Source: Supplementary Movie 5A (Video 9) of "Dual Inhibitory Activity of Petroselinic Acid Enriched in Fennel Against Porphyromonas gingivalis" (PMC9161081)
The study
The authors test an n-hexane extract of fennel seeds, and petroselinic acid (PA), a fatty acid from it, on the periodontal bacterium P. gingivalis and on its gingipains, proteases that it releases into the culture medium.

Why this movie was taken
It belongs to a series of time-lapse movies of human oral squamous carcinoma cells (Ca9-22), grown as a confluent monolayer and given cell-free culture supernatant of wild-type P. gingivalis. Here the supernatant was first incubated for 10 min at 37°C with PA at 500 µg/mL, the lowest of three PA doses filmed; other movies use a vehicle control or the fennel extract. Single-panel bright-field images, no stain or fluorescent marker. One frame per minute for 30 min, 31 frames; the printed clock runs from 00:00 to 00:30 (h:min), followed by the label "PA 500". No scale bar is given.

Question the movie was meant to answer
What happens, if anything, to the appearance and arrangement of the cells over 30 min in supernatant preincubated with this dose of PA?

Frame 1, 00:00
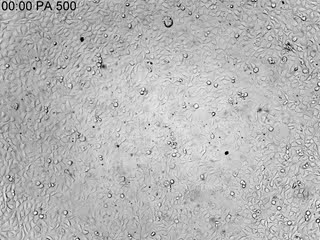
Ca9-22 cells, an epithelial line from oral squamous carcinoma, form a confluent sheet here, a simplified stand-in for the gum epithelium. Such cells stay flat because integrins anchor them to matrix on the dish while cadherin junctions hold them to their neighbours, both working against the pull of their actomyosin. Gingipains, the Arg- and Lys-specific cysteine proteases in P. gingivalis supernatant, are known from gingival keratinocytes to cut mainly adhesion molecules, and enough of them rounds and detaches cells that are still alive (PMC7198712). If those tethers are lost, cortical tension should round the cells up and open gaps between them. The movie asks whether 10 min with the lowest PA dose has disarmed the supernatant enough to prevent this. Cell shape is only an indirect readout of protease activity, and the fatty acid could also act on the cells themselves.

At 00:00 the sheet is still attached and spread: thin, closely packed, often elongated cells bend light so little that their borders are faint. The sheet looks continuous apart from a small featureless patch to the right of the centre, a few rounded-cell widths across, which is either bare dish or covered by very flat cells. Scattered bright, round cells, single or in small clusters, are thicker and probably mitotic, dying or loosely attached; they are the baseline against which any new rounding must be judged.

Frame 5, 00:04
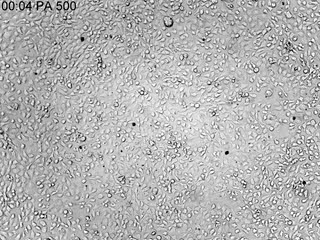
The sheet is already losing its flat form: within four minutes many Ca9-22 cells have pulled in their edges and thickened, although the change is less than half complete. At one minute it is slight. By two minutes short, bright-centred cells stand out, most clearly at the sheet's lower right, with the lower left close behind; by four minutes such cells are scattered over the whole field, while many central and upper-left cells are still faint or spindle-shaped. A focus shift could sharpen borders, but it would not shorten the cells.

Such speed suits tethers being cut while actomyosin tension pulls the edges in, as in cultures lifted with proteases, rather than slow death; in HeLa cells, partial loss of adhesion is itself enough to trigger contractile rounding (PMC10165398). Probably enough gingipain survived this PA dose to cleave adhesion proteins. Cells in the companion vehicle movies retract on much the same schedule, so PA is not needed to explain it, though low calcium or another component of the added fluid could contribute. Many cells are still oval or spindle-shaped and have stayed put, so some anchorage probably remains.

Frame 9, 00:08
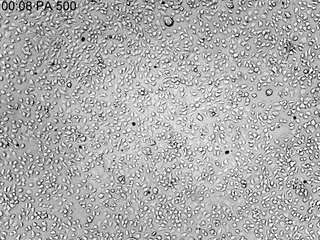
The cells are still losing their spread form, and the laggards are now catching up: by eight minutes nearly the whole sheet has become compact, bright-centred bodies, and about three quarters of the eventual change has happened. Central cells that were faint and flat at four minutes shorten and gain sharp edges step by step, at a gradually falling pace. One unusually large cell at the right, barely outlined at four minutes, has drawn into a thick, dark-rimmed ball.

Narrow gaps open because each cell shrinks its footprint roughly in place; I see no sheet peeling away or wholesale drifting. Many cell-cell contacts have therefore probably been lost, although some neighbours still touch, while attachment to the dish largely persists. The spindle-shaped cells aligned at the upper left shorten more slowly, perhaps held by more remaining adhesions. Continued retraction suits ongoing proteolysis by surviving gingipain, but shape alone cannot show that the enzyme is still active.

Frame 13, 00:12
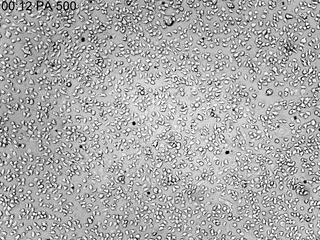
The sheet is moving from shrinking in place to rearranging: the Ca9-22 cells are now mostly compact, and many shift slightly toward neighbours, forming short chains and small clumps with slightly wider bare lanes between them. Rounding itself has slowed, with the remaining spindle-shaped cells at the upper left and centre shortening further. The regrouping builds gradually and is clearest by 11 to 12 minutes, when a curved row of cells near the centre has bunched up and cells near the top, left of centre, are crowding together. Fixed dark specks hold their positions, so this is not stage drift.

Cells that stay in contact while gaps open elsewhere may keep some cell-cell links, or may stick again after separating; either way, as their hold on the dish weakens, contraction or adhesion can draw them together. Most cells shift by only a small part of a cell width, so matrix attachment is weakened rather than gone. Patchy, continuing proteolysis would fit, but shape alone cannot exclude a PA effect on the cells.

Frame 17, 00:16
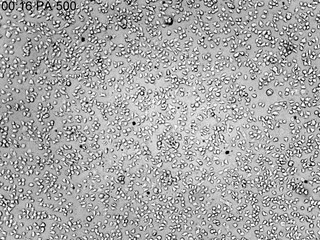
The Ca9-22 cells are now in the most active stretch of regrouping, with little rounding left to do. Neighbours edge together, so short chains and clumps tighten and the bare lanes between them widen, most clearly on the left and in the centre. Near the top, left of centre, crowding cells form a dark-edged knot with overlapping outlines. Most cells move only a fraction of a cell width and few move more than one, and they converge on different local clumps, which argues against fluid simply sweeping loose cells one way. More likely, cell-cell contacts and cortical contraction pull cells together as their grip on the dish weakens.

A few cells right of centre remain elongated, so anchorage is being lost unevenly. I see no obvious mass detachment. Most cells remain sharply outlined and bright-centred, which speaks against widespread lysis by PA. One large rounded cell just right of centre is an exception: it loses its dark rim between 15 and 16 minutes without moving or widening, so it has probably lost thickness or membrane integrity. Without a viability dye, subtler damage elsewhere cannot be excluded. Continued slow loosening is compatible with residual gingipain activity, but does not prove it.

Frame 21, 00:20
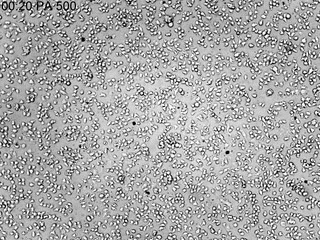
The Ca9-22 cells continue to gather, and some clumps now look thicker as well as tighter. The cluster just below the centre draws in adjacent cells over several minutes, leaving a clearer bare strip on its left. In the upper left, a row of cells contracts at its end into a small, heavily outlined knot by 20 minutes, while the knot near the top, left of centre, persists. Cells in such knots are probably starting to ride up on one another, as expected when contact with neighbours or cortical tension outweighs a weakening grip on the dish. The aligned spindle-shaped cells at the upper left are still shortening.

Surviving cadherin junctions could supply the cohesion, but so could new stickiness: some gingipains carry adhesin domains, and DNA from any damaged cells can glue others together. The frames cannot separate these.

The loosening remains incomplete, because many single cells hardly move and a few right of centre stay elongated. No wholesale detachment or general re-spreading appears, so the cells show no recovery from the early retraction.

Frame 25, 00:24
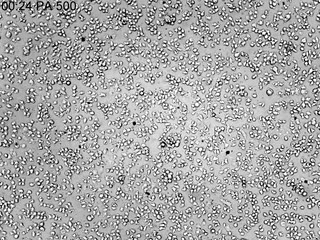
The Ca9-22 cells are still gathering, but the change is now small and concentrated in the existing groups. The cluster just below the centre rearranges with heavy, overlapping outlines, and its left and right edge cells take on dark rims that vary from minute to minute, the left one being strongest at 24 minutes. Such rims suit cells lifted partly out of the focal plane, so clumped cells may be climbing over one another, though flickering rims are weak evidence for stable stacking. In the upper left and centre, chains draw in slightly and the bare patches between them become a little clearer.

This slow phase probably reflects a sheet whose tension was mostly released early: contact between neighbours now pulls in cells whose remaining footholds give way one at a time. Most cells barely move and a few right of centre stay elongated, so some anchorage persists. The slowing does not show that protease activity has fallen, since few spread cells remain to respond. I see no general re-spreading, mass detachment or widespread lysis.

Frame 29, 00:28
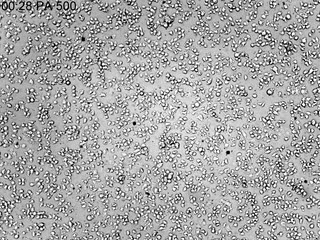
The Ca9-22 cells have nearly settled into their rounded, loosely clumped state, and only local regrouping continues. In the upper left, neighbours draw stepwise into a narrow, dark-edged chain beside a bare patch, and the small group to its left bunches more tightly; the knot near the top, left of centre, hardly changes. Contact between cells therefore still outweighs anchorage in places, probably through remaining junctions, although adhesive bacterial or cell debris could do the same.

The cluster just below the centre rearranges rather than simply tightening: its left-hand cell loses its distinct rim at 25 minutes, and a dark edge is back there by 27 to 28 minutes. Cells in the clump are probably shifting slightly up and down.

Most other cells hold their places, and a few right of centre stay elongated, so some footholds survive. With no general re-spreading, this PA dose has not preserved the sheet. It does not look like the vehicle control, however: there, by the same time, cells have pulled together into large, thick clumps with broad bare dish between them and are still moving. Here anchorage to the dish has therefore been lost less completely.

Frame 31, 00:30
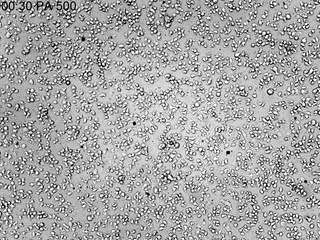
The Ca9-22 cells end the half hour rounded and loosely clumped, with only small local rearrangements in the last two minutes. In the upper left, the narrow chain bunches at its middle into a compact knot, and the small group to its left tightens as well. Contacts between cells therefore still pull in neighbours where footholds have weakened. In the cluster just below the centre, dark-edged cells are present on both its left and right sides, while nearby single cells look unchanged. That favours clumped cells shifting up and down over one another rather than a field-wide focus change.

Most cells stay put, and there is no general re-spreading. Overall, the sheet lost about three quarters of its spread form within the first eight minutes, then slowly regrouped without wholesale detachment, leaving only about 6% of the field as smooth bare lanes. In the vehicle movies rounding is about as early, but roughly a third of the field ends bare. This fits partial inhibition: gingipain activity surviving this PA dose is enough to round the cells but frees them from the dish less completely. A direct effect of PA on the cells, or differences between fields, could still contribute.

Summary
Ca9-22 cells stay flat because integrins anchor them to matrix and cadherin junctions bind them to neighbours, both resisting actomyosin tension. Gingipains are known from other work to cut adhesion molecules (PMC7198712). At 00:00 the sheet was spread and faint, with scattered round cells already present. Retraction was slight at 00:01, clear by 00:02, a little under half complete at 00:04 and about three quarters complete by 00:08, when nearly all cells were compact bodies that had shrunk roughly in place. Many contacts with neighbours had therefore probably failed before the cells could leave the dish. From about 00:11 the balance shifted: cells moved, mostly by a fraction of a cell width, into chains and clumps, opening narrow lanes. Remaining cell-cell contacts or new stickiness probably pulled them together as footholds weakened. Regrouping was most active from about 00:11 to 00:18; from 00:20 to 00:30 change slowed and became local. Most cells stayed near their starting places, and I saw no general re-spreading, mass detachment or widespread lysis.

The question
In supernatant preincubated with 500 µg/mL PA, the monolayer rounds up, separates and then regroups into loose clumps, so this dose did not preserve it. Compare 00:00 with 00:04 and 00:08 for rounding, and 00:08 with 00:16, 00:24 and 00:30 for clumping. The two vehicle movies show what the dose changed. Their cells round on a similar schedule, with half of the change by four to five minutes, but then gather into large, thick clumps, keep moving to the end and leave about a third of the field bare, against about 6% here. In the 1,000 µg/mL PA movie rounding is later, half done at seven to eight minutes, and in the 2,000 µg/mL movie little happens before 00:04, although its early frames are hazy. Partial inhibition of gingipains that grows with dose fits best. Shape does not measure activity, there is one field per PA dose, and fields differ in density. A direct effect of PA on the cells cannot be excluded, nor can an effect of the medium, because none of the movies I compared leaves the supernatant out.

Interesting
First, rounding was slightly uneven: the lower-right and lower-left edges led the central and upper-left cells by a minute or so. This could reflect uneven delivery of supernatant or local differences in adhesion, but edges also lead the centre in the vehicle movies, and bright-field contrast is weaker at the centre. I am moderately sure of the pattern, not the cause. Adding fluorescent dextran with the supernatant, and staining focal adhesions beforehand, would help separate them.

Second, rounded cells gathered into clumps instead of floating away, and gathered much less than in vehicle. Cohesion may outlast anchorage, or gingipain adhesin domains or released DNA may glue cells together, while PA treatment probably leaves more footholds on the dish. The difference is clear; the mechanism is a guess. E-cadherin imaging, adhesin-deficient supernatant and DNase would test it, and blebbistatin would test the need for contraction.

Third, aligned spindle-shaped cells at the upper left shortened late, until about 00:22, and a few cells right of centre stayed elongated to the end. They may have stronger adhesions or lower contractility; I am moderately sure of the difference. Live paxillin and myosin reporters, followed by washout with a gingipain inhibitor, could show which cells retain footholds and can re-spread.

